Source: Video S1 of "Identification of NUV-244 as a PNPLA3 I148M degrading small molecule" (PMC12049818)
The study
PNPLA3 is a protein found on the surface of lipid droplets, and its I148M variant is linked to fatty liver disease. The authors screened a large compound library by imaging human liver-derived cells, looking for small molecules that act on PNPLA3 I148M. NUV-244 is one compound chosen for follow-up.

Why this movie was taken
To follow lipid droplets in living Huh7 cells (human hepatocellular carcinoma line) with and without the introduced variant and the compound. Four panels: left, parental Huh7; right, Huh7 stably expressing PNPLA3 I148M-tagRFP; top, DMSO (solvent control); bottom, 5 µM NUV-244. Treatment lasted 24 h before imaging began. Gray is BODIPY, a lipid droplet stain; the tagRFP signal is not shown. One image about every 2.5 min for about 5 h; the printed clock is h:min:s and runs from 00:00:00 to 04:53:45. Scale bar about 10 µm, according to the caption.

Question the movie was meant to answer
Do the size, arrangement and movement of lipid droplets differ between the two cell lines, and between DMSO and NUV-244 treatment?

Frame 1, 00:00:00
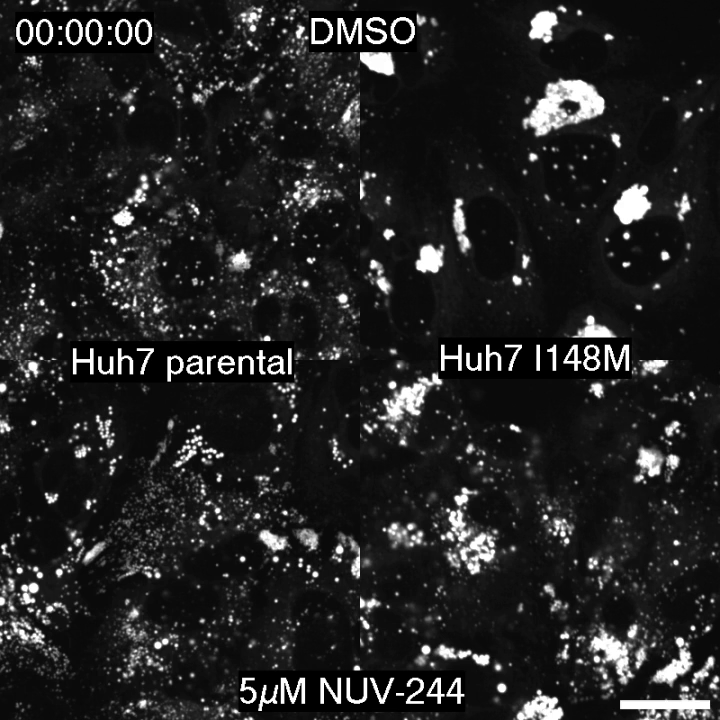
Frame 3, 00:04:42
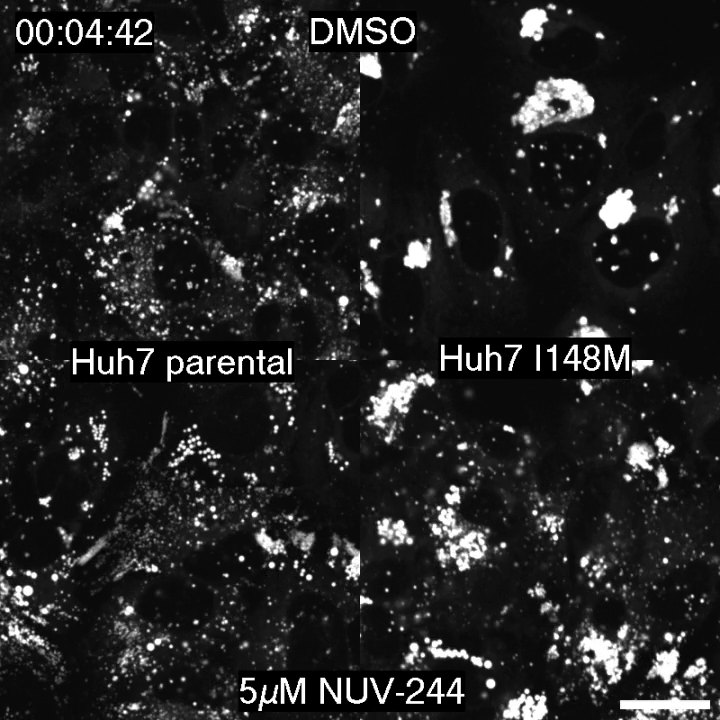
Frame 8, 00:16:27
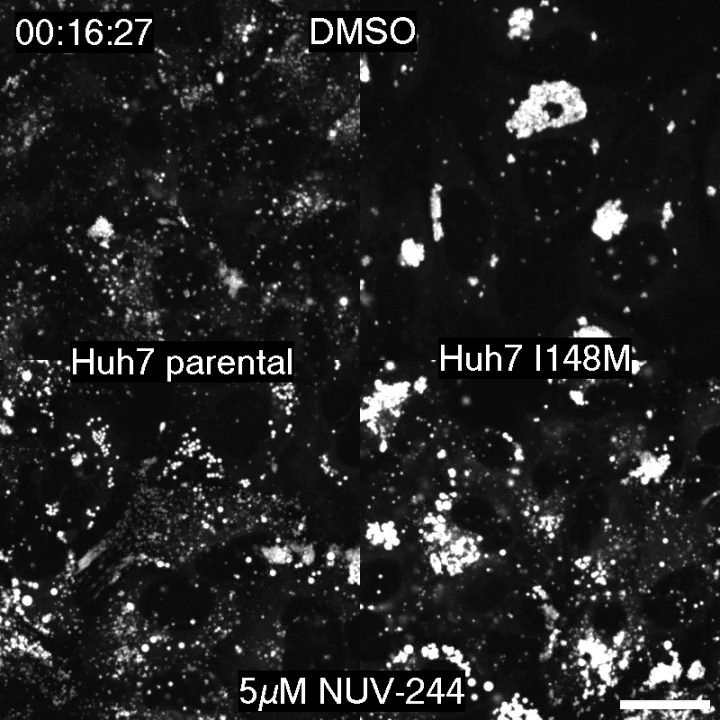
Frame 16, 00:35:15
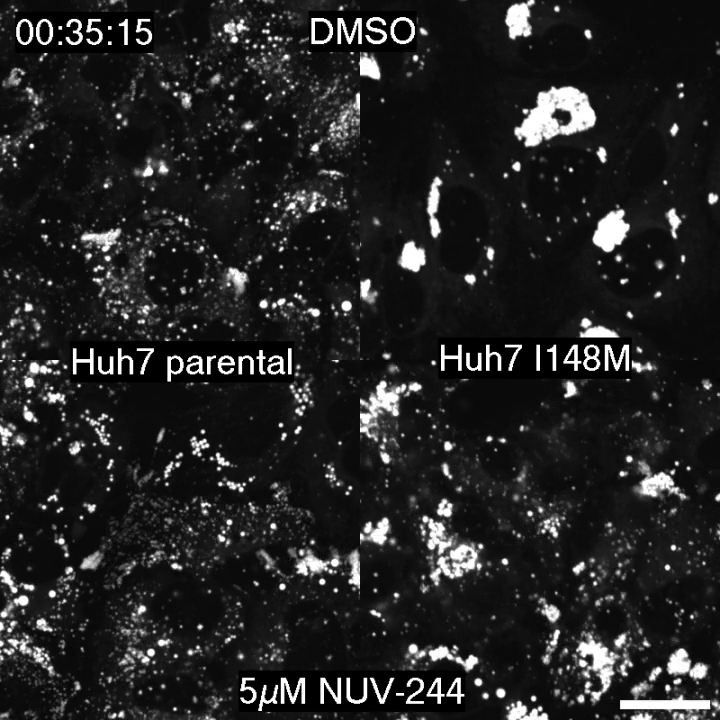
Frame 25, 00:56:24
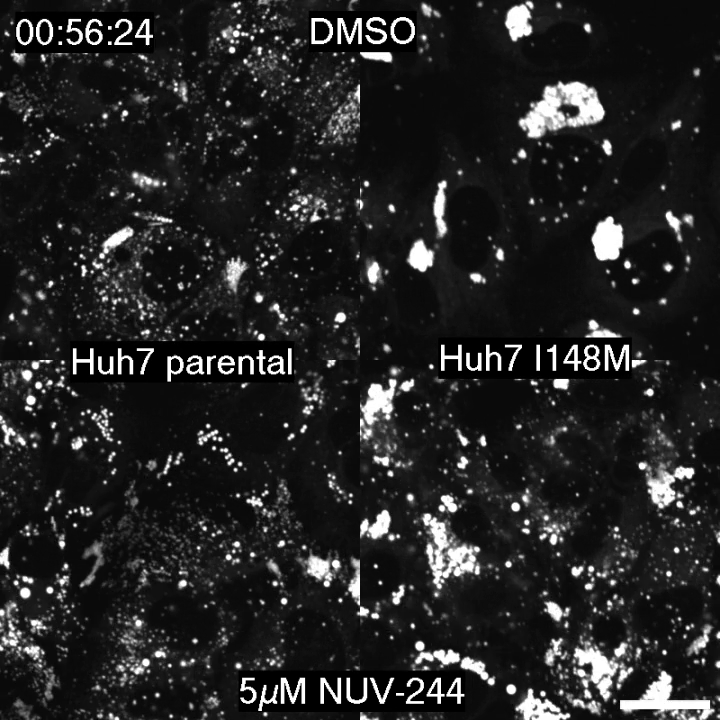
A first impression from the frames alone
The later split of the largest mass begins at a droplet-free hole present from the start. Frames: the mass has a dark internal hole in frame 1. A notch cuts toward it by frame 33, hole and notch join into a cleft by about frame 42, a thin inner bridge reappears around frames 62-71, and the lobes part at this boundary by frame 126. The lobes do not visibly scatter. Inference: the hole may mark something that excludes droplets, such as a centrosome with Golgi, a vacuole or a fold of the nucleus, so the mass may have been a ring or horseshoe gathered around an organelle rather than a uniform aggregate that cracked at random. The notes treat the line as weak adhesion and do not ask what occupies the hole.

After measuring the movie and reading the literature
One fat droplet clump splits along early seams
In one liver-derived cell carrying the PNPLA3 risk variant, a large clump of fat droplets had a hole and two faint seams beside it from the first image and came apart at those seams over five hours, but a second clump with a similar early seam bent without splitting, so a seam does not always foretell a break.

This concerns one clump in one cell. The largest droplet mass in the untreated I148M panel has a dark hole from the first frame, and it later divides beside that hole. The hole is about 190-220 px through frame 23, then flattens; the mass becomes two bodies at frame 33 or 41 depending on threshold, is bridged again by frame 62, and parts at frame 120. Duplicate frames and drift do not explain this.

The wall around the hole has two dim seams, above and below its left edge, from frame 1. Their bearings (about 115 and 250 degrees) match the crack at frame 33. The reader's "horseshoe" therefore fits the right half, with a left lump closing its mouth. But the cleft does not follow whatever is in the hole: it passes the left edge, and the hole travels with the right lobe and narrows to a slit. The hole's grey level is near that of nearby cytosol and above the nucleus, so no organelle is needed. None was marked, so none is excluded; published clustering near the centrosome and I148M changes at the Golgi keep it a rival.

What opened the seams is untested. The lobes begin to bend relative to each other near frames 16-20, before the upper seam falls steeply at frames 28-31. This order is compatible with bending opening weak junctions, but does not show it; active pulling, as reported between dissociating droplets, would also fit.

Several checks went against a wider claim. A second mass, a strip beside another nucleus, had an early waist that closed, and it bent into an L without splitting: 1 of 2 seamed masses split. In the main mass another dim band never opened, and the hole alone would make the cheapest place to cut. The lower seam nearly disappeared in two frames. Uneven dimming of the lobes, which suggested a height step, appears in some dim frames and not others.

The source paper describes clustered, less mobile droplets and droplet dispersion under treatment, and nothing on holes or predicted splits in the passages, figures and supplement page examined. Fragmentation of tight clusters into smaller ones is known in another system. What remains is a neat single case with clipped intensity, no z-stack and no second movie. Z-stacks of many I148M clumps with centrosome and Golgi markers would show whether early seams predict breaks more often than chance.

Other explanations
1. Organelle (centrosome/Golgi, lysosome or vacuole) in the hole with the ring gathered around it (about 20%). For: stable perinuclear hole; Plin1-coated clusters lie near gamma-tubulin; I148M Hep3B cells have enlarged, lucent Golgi cisternae and more droplet-Golgi contacts. Against: the hole flattens to a slit with no bright membrane or round remnant, and the cleft runs past it. A soft or departing organelle is not excluded.
2. The hole as a simple weak spot in one mass, with no earlier two-lump structure (about 10%). For: a cut through the hole costs least by geometry. Against: it does not predict the stable 115 and 250 deg bearings, which are not the thinnest wall.
3. Focal gap between two clusters at different heights (about 10% as the whole story; may contribute to the seams). For: uneven dimming. Against: the hole is enclosed on the right by one continuous lobe through frame 23.
4. Random cracking of a uniform mass (under 5%). Against: bearings visible from frame 1.
5. Nuclear fold (under 5%). Against: hole level is above nuclear level; the nucleus is a separate dark disc.
Not exclusive: actomyosin or motors may have pulled the lobes apart; untested.

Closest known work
NEAREST: PMC3692517 (opened passages): Plin1-coated clusters near the microtubule-organising centre fragment into smaller tight clusters before dispersing. Same: a tight perinuclear cluster divides into intact sub-clusters. Differs: HEK293, Plin1, isoproterenol, minutes. LEFT AS NEW: only that in one I148M clump the break line was visible beforehand beside a hole; not found in the passages read.
PMC11067037 (opened): I148M gives more droplet-Golgi contacts and lucent enlarged Golgi cisternae in Hep3B. Same: variant, hepatoma line. Differs: no cluster splitting in the passages read.
PMC5380971 (opened): actomyosin foci between dissociating droplets, U2OS. Same: separation at contacts. Differs: droplets, not a large clump.
PMC10120019 (opened): droplets indent hepatocyte nuclei. Same: droplet-nucleus mechanics. Differs: no clump splitting followed.
PMC3764060 (listing only): AUP1 promotes droplet clustering.

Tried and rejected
Artefacts (duplicates, drift, sharpness): none explains the hole. Generality of holes: parental panels have few, small holes; no other I148M DMSO mass has one; the NUV-244 I148M panel has many, but these are gaps in loose overlapping clusters, some crossed by the scale bar, so untestable. Generality of seams: the strip's early waist closed and did not split, a negative. Another mass (x about 600, y 240) showed dark furrows in frames 41-53 while going out of focus; excluded from the count. Whole-mass cut test: does not separate pre-existing seam from simple hole geometry, and found a dim band that never opened. Concavity as a bending measure included the cleft; replaced by lobe-edge angles, which themselves become unreliable after about frame 52. Gap area does not separate slit from cleft after the break. Physical sizes not given: scale bar doubtful.

